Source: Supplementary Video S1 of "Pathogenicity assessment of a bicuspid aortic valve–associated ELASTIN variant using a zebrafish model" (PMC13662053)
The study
The authors made zebrafish lacking both elastin genes (elna and elnb), examined the heart, outflow tract and aortic valve, and used these fish to test a human ELASTIN variant found in a family with bicuspid aortic valve.

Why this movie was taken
It is the wild-type reference for aortic valve imaging; a companion movie shows an elna/b double knockout. A living, anaesthetised 7-day-old larva was mounted in agarose and filmed with a two-photon microscope (25× water immersion objective). The single green channel is BODIPY-FL ceramide, a fluorescent lipid dye applied the day before; it is a general stain, not a valve-specific marker. One panel, 50 frames, 256 by 256 pixels. There are no labels, clock or scale bar in the frames; frame interval, pixel size and orientation are not stated. The paper's stills of this region label the outflow tract, left and right valve leaflets and ventricle, but this movie does not.

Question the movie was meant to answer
What do the aortic valve and its surroundings look like in a wild-type larva, and what, if anything, changes over the cardiac cycle?

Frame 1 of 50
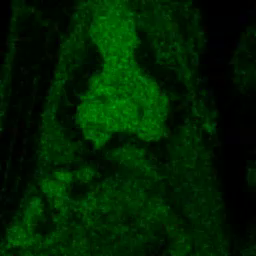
This is the outlet of a beating larval heart. The ventricle ejects blood through a two-leaflet aortic valve into the outflow tract (the bulbus arteriosus in fish), which leads to the ventral aorta and gills. In zebrafish generally, the bulbus stretches as it receives each stroke and recoils as the ventricle relaxes, smoothing flow to the gills. The leaflets, endothelium-covered flaps, part with forward flow and close when pressure reverses. Elastin helps give the bulbus wall its stretch and recoil, so this wild-type larva sets the reference for fish lacking elna and elnb.

Here the strongly stained body, a broad chamber narrowing to a neck that widens again beyond, is probably the outflow tract continuing toward the ventral aorta. The two lobes flanking a dark notch at its base probably mark the valve region, with the dim, patchy tissue beyond possibly ventricle. Ceramide dye can label membranes and fluid alike, so wall, leaflet and blood cannot be cleanly separated, and the small dark gaps inside the body could be leaflet edges or unstained space. The broad chamber would suit a blood-filled bulbus, but one frame cannot establish the cardiac phase or whether the valve is open.

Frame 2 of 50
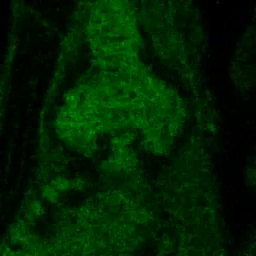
The ventricle is probably ejecting, and the outflow tract is taking up the stroke. The chamber is roughly 40% wider than in frame 1 and its neck toward the ventral aorta has opened out too, as expected when pressure stretches a compliant wall. Frame 1, which I suggested might suit a blood-filled bulbus, now looks like the emptier state.

At the base, a stained column now bridges the formerly dark notch between ventricle and outflow tract, with a dark gap on each side. This fits an open valve: blood passing through the middle, with the gaps probably being the two leaflets pushed aside, or unstained space around them. If so, much of the stained interior is dyed plasma, and the new dark specks and streaks could be blood cells smeared by scanning during rapid flow. Tissue shifting through the focal plane could produce part of this, and with the frame interval unknown, the two frames may not belong to one beat.

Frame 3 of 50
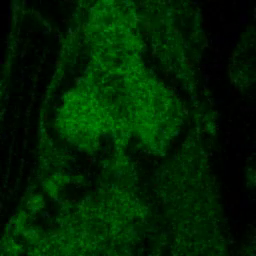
The outflow tract is still holding its stroke volume, and the valve is probably late in ejection, with its leaflets starting to come together. The chamber stays about as wide as in frame 2, so its wall has barely begun to recoil, and its shoulder toward the ventral aorta is slightly fuller. At the base, the stained column has thinned by about half but still connects ventricle to chamber. The dark gaps beside it are now two rounded, nearly symmetrical fingers projecting into the chamber. Their persistence favours paired leaflets over chance unstained space, though a small shift in focal plane could also narrow the column.

Inside the chamber, the flanks are more evenly stained, while a dimmer, mottled core lies in line with the valve. Blood cells, which would exclude dyed plasma, may be concentrated in the central stream, with plasma-rich blood lingering beside and behind the leaflets. In valves generally, such side pools help leaflets close as flow slows, but flow direction cannot be read here.

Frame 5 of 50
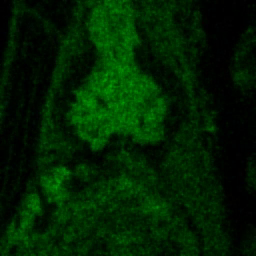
The valve has probably closed, and the outflow tract is now recoiling and pushing its stored blood on toward the ventral aorta. The stained column joining ventricle and chamber is already gone in frame 4, and the two dark fingers have merged into one notch, as expected if the leaflets have met; a faint strand in the notch could be their contact line or residual dye. The chamber narrows in both steps, more in the first, ending about a fifth narrower than in frame 3, and its neck also tightens. Recoil thus continues after the valve seals, which would keep blood moving forward while the ventricle relaxes.

As the chamber shrinks, the unstained band around it widens and its edge becomes scalloped. This would suit a wall that thickens and folds its lining as tension falls, although the band could include pericardial space. The mottled core has also filled in, consistent with the ejection stream ending. The state resembles frame 1, supporting its rereading as the emptier phase.

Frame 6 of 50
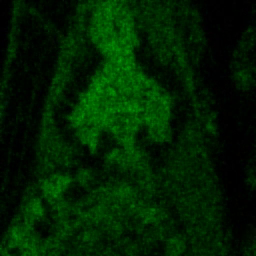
The valve has probably begun to reopen for a new ejection. A narrow stained column again links the ventricular side to the chamber, and the single notch of frame 5 has split back into two dark fingers. The same paired shapes returning on either side of a central channel strengthens their reading as leaflets. The channel lies nearer one finger, and the other looks broader, so the leaflets may part unequally or be cut obliquely by the focal plane. A brighter patch just below the channel is probably dyed blood gathering at the ventricular outlet.

The outflow tract has barely started to refill. The chamber is only about 4% wider and its edge is still ragged, while the neck toward the ventral aorta is roughly a tenth narrower than before, as if still draining. The base is not necessarily filling before the far end: if each frame is drawn line by line, the neck may simply have been caught a little earlier in the beat. A late-closing valve seems less likely, since the channel was absent in frame 5.

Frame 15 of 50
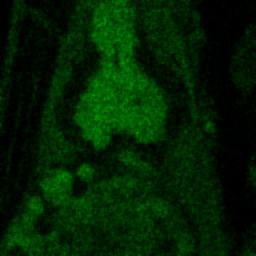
The valve and outflow tract are repeating the same beat without lasting change, and the current state is the emptier, closed-valve phase. Across the latest cycle, about five frames as sampled, the closed chamber widens by nearly 40% while a stained channel opens between the paired dark fingers. The base again appears to swell before the neck toward the ventral aorta, but only by the small fraction of a frame that line-by-line drawing alone could produce. The chamber and neck may therefore fill together, and no filling order can be read. The channel then disappears while the chamber remains fairly wide. Narrowing is steepest as the valve closes and slower afterward, as expected of an elastic wall recoiling behind a closed valve.

The rounded stained pockets on the ventricular side change in the opposite sense, shrinking as the outflow tract swells and enlarging as it empties. They are probably blood-filled spaces between ventricular muscle ridges, squeezed in systole and refilled in diastole, although tissue crossing the focal plane could mimic this. The separate stained patch below the closed notch may be blood waiting at the outlet.

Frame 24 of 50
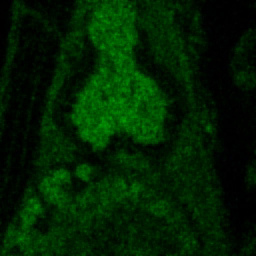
The beat is stable. The outflow tract has returned to the same emptier, closed-valve state as in frame 15, with nearly identical chamber width and notch shape, so wall recoil and leaflet closure show no visible drift.

The latest cycle clarifies the order. The leaflets part while the chamber is still narrow, with a stained channel between two dark fingers. Only then does the chamber swell by about 40%, so opening probably precedes stretch of the wall. The channel is gone while the chamber is still wide, and the chamber then shrinks over the closed valve as its edge turns finely jagged, consistent with a lining that folds as tension falls. The ventricular pockets are still small just after closure and enlarge afterward, as expected if the ventricle relaxes before it refills.

Dark streaks linger in one chamber flank for two frames after closure and are gone by this frame, so they were probably blood cells carried off rather than a fixed structure. If so, the side pools are not reliably plasma-rich, as I suggested at frame 3; passing lining folds could look similar.

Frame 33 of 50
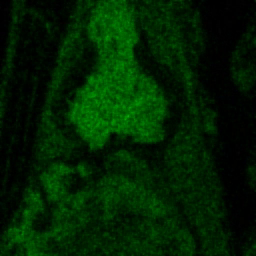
The outflow tract and valve are still cycling normally. In the emptier, closed-valve state, the chamber is within a few percent of its width in frame 24 and the notch has the same form, so this wild-type wall and valve show no sustained change.

The latest beat adds detail on closure. The stained channel between the dark fingers narrows to a thin waist while the chamber stays fully swollen, and the chamber narrows by about a sixth only once the channel has gone. The leaflets therefore probably come together at peak filling, as inflow wanes, with most wall recoil following. This time the chamber was already wide when the valve was first seen open, so opening before stretch is not confirmed here.

A dark spot held almost still mid-chamber while the valve was closed, then vanished with the next ejection. It was probably a blood cell or clump lingering in slow flow, although it could have left the focal plane.

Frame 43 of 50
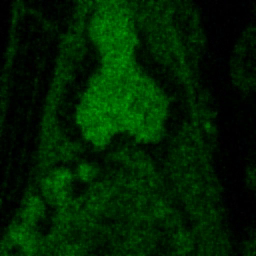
The outflow tract and valve show no lasting change. In the closed-valve state the chamber is about 6% narrower than in frame 33, a difference small enough to reflect sampling a slightly different moment of recoil.

The latest beat shows the elastic reservoir most clearly. The valve is already wide open while the chamber is part-filled, and the chamber peaks only as the stained channel between the leaflets thins, which supports closure beginning near peak filling. Once the channel is gone, the chamber shrinks over three steps, each smaller than the last, as expected of a stretched wall losing tension as blood drains toward the gills.

At peak filling, a mottled central stream lies between more strongly stained flanks, one clearly brighter. This again favours plasma-rich side pools, perhaps unequal between the two leaflets. A dark spot then appears in the other flank and fades, so it is more likely a lingering blood cell than wall, although a lining fold remains possible.

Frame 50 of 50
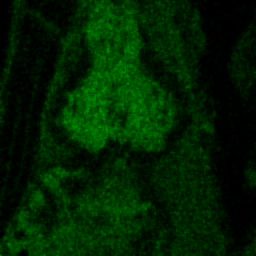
The valve has just closed, and the outflow tract is early in its recoil, so the difference from frame 43 is one of cardiac phase, not lasting change. The chamber is about a quarter wider than in frame 43 and its neck toward the ventral aorta roughly 40% wider, while the stained channel between the leaflets is gone. The ventricular pockets are still small, as expected if the ventricle has not yet refilled.

In the latest beat, the leaflets were widely parted while the chamber had barely begun to swell, supporting opening before most of the stretch. The channel then narrowed at peak width, and the chamber lost about an eighth of that width as it disappeared. Dark spots just beyond the closed leaflets are probably blood cells left from the ejection stream.

Across the movie, this wild-type valve repeatedly opens and closes and its outflow tract fills and recoils without visible drift. The recoil fits an elastic wall, but elastin itself is not labelled.

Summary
The ventricle ejects through a two-leaflet valve into the outflow tract, which stretches with each stroke and recoils, probably keeping blood moving toward the gills while the ventricle refills. There are about eleven expansions, starting near frames 2, 7, 11, 16, 21, 25, 30, 35, 39, 44 and 49. One beat therefore takes about 4.7 frames; the time in seconds is unknown. In frames 2–3 the chamber widens by about 40% and a stained channel, probably dyed plasma, runs between two dark fingers, probably the leaflets. By frames 4–5 the channel has gone and the chamber is narrowing, so recoil continues behind a closed valve. Later beats repeat this. In several, the leaflets part before most of the stretch (frames 6, 20, 34, 48) and approach each other near peak filling. The chamber and neck fill together once the line-by-line drawing of each frame is allowed for. The ventricular pockets shrink as the outflow tract swells and enlarge as it empties. Closed-state width varies by only a few percent, without sustained drift; frame 50 catches early recoil.

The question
The movie answers it partly. A wild-type larva shows a broad outflow chamber, a narrower neck toward the ventral aorta, and two similar dark projections at the base that fit paired leaflets. Over the cycle, the projections separate around a stained channel (frames 2, 3, 6) and merge into one notch (frames 1, 5, 15, 33), while the chamber fills and recoils. This repetition is clear. Leaflet thickness, attachment, complete sealing and backflow are not, because the dye does not separate tissue from blood and only one plane was filmed, at about five frames per beat. In other zebrafish larvae, backflow was no longer seen by 6 days (PMC6779468). In the companion elna/b knockout movie the chamber's width varies by only about a tenth, but the view differs and it is one fish against one, so elastin's role and normal variation remain open.

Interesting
First, the neck stretches proportionally more than the chamber, typically about 50% against 40%, yet the vessel beyond it widens by only about 25%. The neck may be locally compliant or have less muscle tone, rather than the far outflow tract being softer throughout. Confidence is moderate for the widening, low for the cause, since the plane may shift. Fast volumetric imaging with a wall reporter, before and after relaxing smooth muscle, would test it.

Second, a dim, mottled stream lies between brighter flanks near peak filling in many beats (frames 3, 12, 17, 26, 40) and fills in during recoil. Blood cells may follow the jet while plasma-rich pools beside the leaflets help closure. Confidence is moderate for the stream, low for its role, as flank streaks sometimes appear. Labelled red cells and high-speed velocity mapping would test it.

Third, the chamber edge becomes scalloped as it empties (frames 1, 5), perhaps because the lining folds when wall tension falls. Confidence is low, because the lining is not separately marked and image noise also roughens the edge. An endothelial reporter, compared with elna/b knockouts at matched phases, would show whether folding occurs and depends on elastin.

